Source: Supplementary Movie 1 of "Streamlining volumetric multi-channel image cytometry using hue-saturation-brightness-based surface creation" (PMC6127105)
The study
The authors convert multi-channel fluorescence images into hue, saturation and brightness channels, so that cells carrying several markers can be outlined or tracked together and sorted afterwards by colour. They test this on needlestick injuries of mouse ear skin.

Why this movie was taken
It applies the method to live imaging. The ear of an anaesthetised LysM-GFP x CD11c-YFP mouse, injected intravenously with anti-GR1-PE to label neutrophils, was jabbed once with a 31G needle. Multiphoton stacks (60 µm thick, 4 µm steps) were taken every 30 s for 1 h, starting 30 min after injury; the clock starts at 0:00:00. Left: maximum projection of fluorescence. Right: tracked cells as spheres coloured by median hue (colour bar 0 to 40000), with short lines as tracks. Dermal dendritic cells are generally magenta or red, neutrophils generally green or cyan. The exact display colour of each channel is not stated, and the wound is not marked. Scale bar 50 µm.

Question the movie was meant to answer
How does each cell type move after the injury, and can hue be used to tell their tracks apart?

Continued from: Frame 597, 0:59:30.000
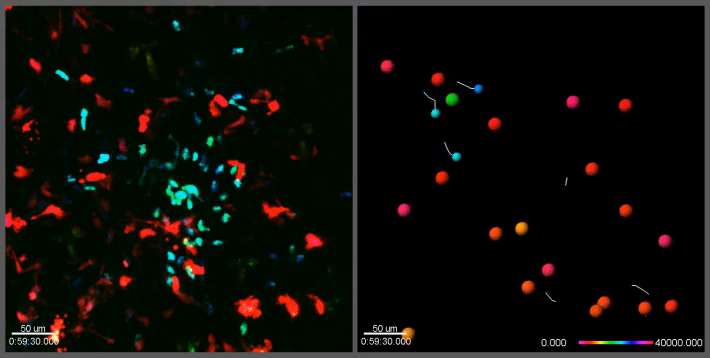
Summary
After a needle jab, neutrophils crawl quickly through the dermis toward a mid-field cluster, while dendritic cells creep slowly, many of them in the same direction. At 0:00:00, about 30 minutes after injury, the cluster is already forming. Neutrophils stream in from the upper group and the flank, often at 12–20 µm/min, and commonly slow or turn on arrival. The share of neutrophils lying near the cluster rises from about a quarter to about half by 0:18. The core then stops getting denser, while the upper group and flank lose more than half their cells by the end. The upper group advances together around 0:33–0:37:30 and partly stalls by 0:41. From 0:41 motile cells also arrive from a far corner, so recruitment continues, thinly, to about 90 minutes. Late neutrophil counts fall, but their signal also dims, so a true loss is uncertain.

The cluster never settles. It is compact at 0:30, shifts toward CD11c-bright fragments near 0:45:30, and has a compact core again at 0:59:30. Most neutrophil–dendritic cell contacts are brief, but one neutrophil stays within about 5 µm of the same spot beside a rounded dendritic cell from 0:05 to 0:24:30; sustained uptake is not shown. Chemotaxis is likely, and LTB4 is a known swarm relay (PMC9576560), but neither the attractant nor the wound is visible. Recording time is probably missing after 0:15:00 and 0:45:00, so speeds across those steps are unreliable.

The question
Partly. Tracked neutrophils average about 13 µm/min and 47 of 51 end nearer the cluster; tracked dendritic cells average about 3 µm/min. Hue broadly separates these behaviours: about 96% of large-sphere readings, mostly dendritic cells, are red to magenta, and about 95% of small-sphere readings are cyan to blue. At 0:18:30 and 0:30:00, trails belong mainly to the second group. The separation is imperfect. Dendritic cells change hue during overlap and sometimes without a neutrophil nearby. Motile far-corner cells shift from violet to cyan as they travel, and one carries a dendritic-cell-sized sphere until 0:51. Many core neutrophils are untracked, how cells were chosen is not stated, and no uninjured control is shown. Hue therefore needs checking against motion and shape. In uninjured ear dermis, dendritic cells already crawl at about 3.7 µm/min (PMC2583051), so injury-specific movement cannot be established here.

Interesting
1. Neutrophils repeatedly gather at CD11c-bright fragments by the cluster, then disperse. A similar fragment group about 200 µm away draws almost none, so fragments alone may not attract; these may simply lie on the route. Recurrence is clear; attraction is a guess. Test with a death dye, higher-resolution three-dimensional imaging and LTB4-receptor blockade.

2. Dendritic cells drift inward. Of 15 followed from the start, 12 end nearer the cluster, averaging about 0.7 µm/min inward. One flank cell covers about 40 µm between 0:18:30 and 0:30, and three far-corner cells cover roughly 90–105 µm each, their tracks starting before the late neutrophils enter there. Fixed structures stay put, so tissue drift is unlikely; the cause is unknown. Test with uninjured ears, neutrophil depletion and a wider field.

3. Three successive far-corner cells share an inward route and the same violet-to-cyan shift. Directed movement is fairly certain; the shared shift suggests a position or depth effect more than identity, which could still be neutrophil or monocyte. Test with Ly6G and CCR2 reporters, a vessel label and single-channel depth calibration.

